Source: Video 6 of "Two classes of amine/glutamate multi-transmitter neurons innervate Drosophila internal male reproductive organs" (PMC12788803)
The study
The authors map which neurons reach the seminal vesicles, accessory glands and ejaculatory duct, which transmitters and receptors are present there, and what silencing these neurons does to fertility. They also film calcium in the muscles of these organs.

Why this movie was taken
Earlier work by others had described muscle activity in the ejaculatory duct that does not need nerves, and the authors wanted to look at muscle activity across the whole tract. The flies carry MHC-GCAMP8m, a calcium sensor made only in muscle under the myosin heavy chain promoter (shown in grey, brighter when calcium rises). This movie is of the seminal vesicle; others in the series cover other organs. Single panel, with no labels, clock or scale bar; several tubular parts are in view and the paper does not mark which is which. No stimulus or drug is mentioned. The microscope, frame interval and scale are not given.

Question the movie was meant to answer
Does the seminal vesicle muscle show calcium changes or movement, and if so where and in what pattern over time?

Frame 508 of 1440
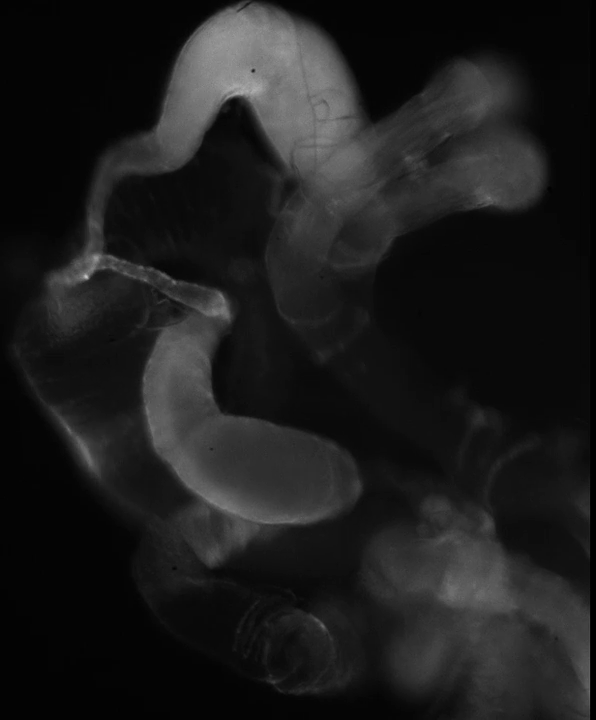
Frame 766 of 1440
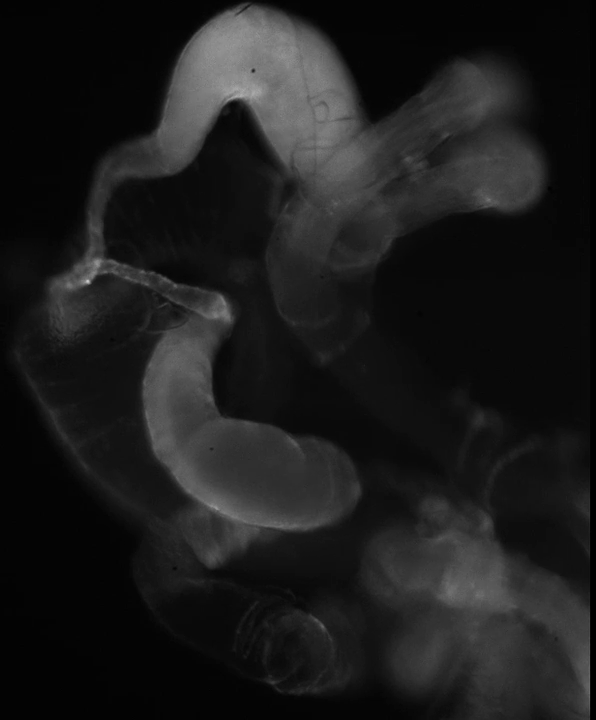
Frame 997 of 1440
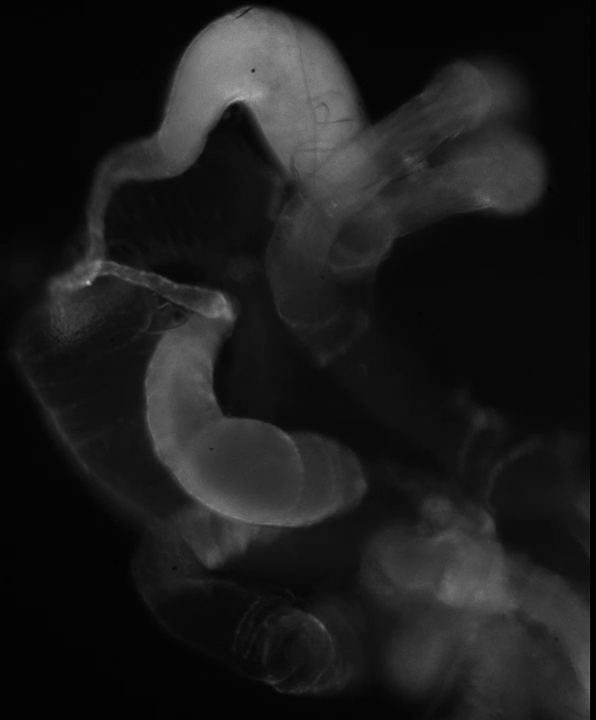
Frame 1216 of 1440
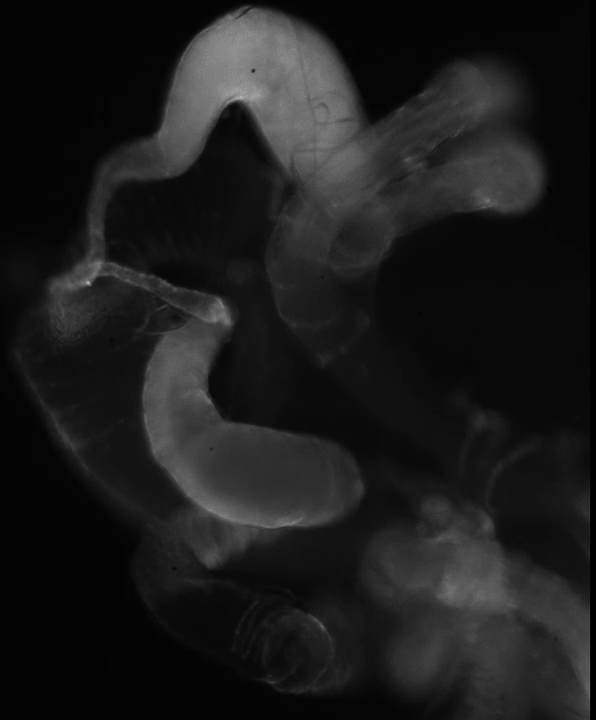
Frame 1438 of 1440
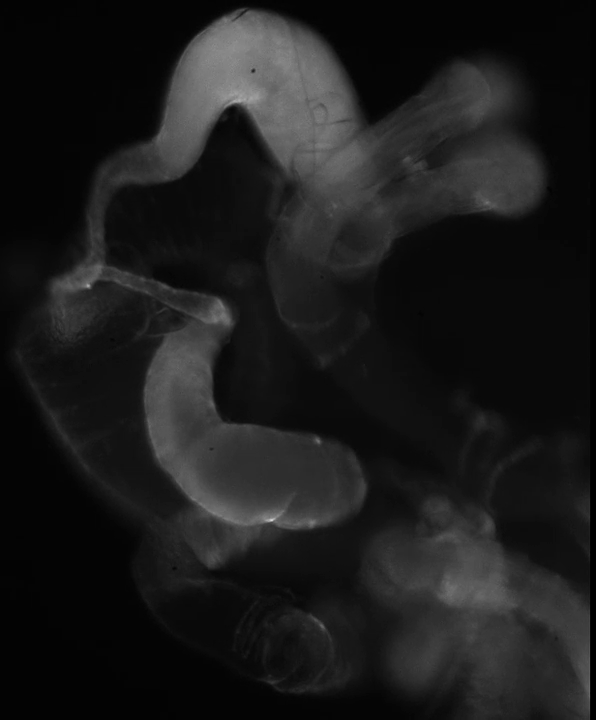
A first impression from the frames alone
Duct rhythm stops abruptly at full amplitude, at about the time a tube wave replaces the next expected beat. The kymograph shows strong transients up to about frame 1192 and none afterwards, with no fading first. The last wave on the large tube tugs the junction near frame 1225. This is about one slowed interval after the final transient, so it arrives when the next beat was due. Note 10 and the summary took this wave as evidence that the tube does not need the duct rhythm. That argument is weak, because the wave falls within a single missed interval. The stop could be pacemaker run-down, loss of nerve input, light damage, or resetting or block by the pull itself. The ducts stay slightly wide and the junction settles a little past its earlier resting position, as if the rhythm had been maintaining tone. Inference: an all-or-none trigger was lost, because the muscle's ability to make a large transient was intact one beat earlier.

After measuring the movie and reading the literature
Sphincter rhythm slows, then quits at full strength
In one filmed fly male tract, the muscle at the outlet of the sperm stores pulsed 40 times, slowed its pace without losing much strength, then fell silent to the end of the film while neighbouring muscle stayed active; a tug from a passing wave coincided with the first missed pulse, but five earlier tugs had stopped nothing, and the cause is untested.

Untested first: no voltage, light dose, nerve state, stimulation or longer record exists here, so the cause of the stop cannot be shown.

The movie shows the outlet of the two seminal vesicles, meeting at the sphincter, which opens into the ejaculatory duct (anatomy inferred from Fig. 1).

The stop is real in this one sphincter. Junction and both distal vesicles flash together 40 times, last at frame 1192, then not for 249 frames; the longest earlier gap was 43.5. The last upper-duct flash had dF/F0 1.25, the preceding four 1.17-1.24, the first five 1.29-1.40. Movement and focus do not hide later beats.

The rhythm was already failing in rate. Intervals grew from about 27.5 to 33-43.5 frames and became irregular. Large responses at falling rate suggest that the trigger failed rather than the muscle. Against this, rate extrapolation does not predict the moment, and junction amplitude had drifted down about 20%.

The duct wave's role is weak but not nil. It starts at 1216, pulls hardest at 1231, and the beat was due near 1228.5. None of five earlier, slightly stronger pulls abolished a beat, and beats came at comparable delays. However, intervals containing a pull ran 1.8 frames over trend (n=5, uncorrected p 0.018), so a small delay, or a final nudge to a failing rhythm, remains possible.

The reader was right that the last wave alone proves little about independence. The whole movie says more: 6 of 6 duct waves first rise inside the visible duct, at scattered phases of 40 sphincter beats. In the Video 7 file, 14 of 14 junction beats precede a duct wave, so coupling differs between preparations. The hidden duct wall is unseen.

Repeat: the only other clearly visible sphincter does not slow or stop. In the Video 9 file a different site, the proximal duct cap, falls silent at undiminished amplitude, and waves continue from lower down.

Active duct and vesicle body argue against general death, but natural bout end, run-down and local light damage are not separable. Tone loss is only suggestive: about 1 px widening, close to early values for the upper duct.

The paper names the sphincter as pacemaker, calls this movie weak and seemingly random, and plots nothing. Bouts are known in the female tract and rate failure with intact amplitude in lymphatic muscle. This is a modest new case, not a demonstrated mechanical reset.

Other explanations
1. ED-wave pull blocks the rhythm (sole cause about 10%; final nudge to a failing rhythm about 20%, overlapping the main account). FOR: timing; intervals containing a pull peak are on average 1.8 frames longer than the trend (n=5: -1.3, 2.6, 0.8, 1.8, 5.1; one-sided permutation p 0.018, one of four comparisons, uncorrected), and the 43.5 interval followed wave five. So a small delay is possible. AGAINST: 0 of 5 earlier pulls (9.5-10.6 px, against 9.2 for the last) abolished a beat; next-interval means show no lasting delay (-1.3); measured by wave start the result is null (-0.7, p 0.79). The lost beat was due 12.5 frames after wave start; earlier beats came 10.1 and 6.4 frames after a start, and 6.5 and 3.9 frames after a pull peak. A transient pull would not by itself explain the 200 later silent frames.
2. Light damage (about 15%, a possible cause of run-down). AGAINST: neighbours active; Video 7 file bleaches more (lower SV region about 127 to 80) without a stop; but dose is unknown.
3. Lost nerve input (under 10%): tract apparently isolated; nerves not manipulated here.
4. Depolarisation block (about 10%): not excluded by falling GCaMP; slight depolarisation accompanied silence in lymphatic muscle.
5. Focus, drift, saturation or file artefact (under 2%).

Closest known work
Nearest: PMC12788803 (source, opened): names the sphincter as pacemaker; no timing or cessation. Left as new: one timed full-amplitude stop after slowing.
PMC1526757 (opened): isolated Drosophila FEMALE tract; contractions in bouts, some parts quiescent, regions largely independent. Same: spontaneous, bout-like, independent visceral muscles. Differs: female organs, movement only, no stop of this kind analysed in passages read.
PMC10146185 (opened): Rhodnius SV, transparent gland and ED contract spontaneously after innervation was severed, about 5-6 per min. Same: separate myogenic SV and ED rhythms. Differs: species; no stops in passages read.
PMC11384908 (opened): metabolic inhibition of lymphatic vessels; frequency falls to near cessation with amplitude largely unaffected, via KATP channels. Same signature; different tissue and a drug cause.
PMC7125298 (opened, passages only): axial stretch changes lymphatic pumping; only relevant to rival 1.
Norville et al. 2010, cited by the source: not found in searches, not read; may describe pauses.

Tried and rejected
First registration failed, redone by correlation. Junction bump at 1225-1240 (about 3 grey levels) tested as a failed beat: it coincides with the pull and is absent from the motion-tolerant measure. Rate extrapolation does not predict the stop. ED waves show no phase locking to beats (R 0.19, n=6, weak power). Wave-start effect on intervals null; pull-peak effect small and uncorrected, kept as evidence for the rival. Claim that Video 9 ED waves end undiminished is withdrawn: at the upper ED site the last waves are 19 grey levels against 21-37 earlier, while at the lower site they are the largest (64 against 32-60), and about 100 silent frames is only twice the last interval (52). Saturation, duplicates, focus loss rejected. No time base: intervals in frames only.

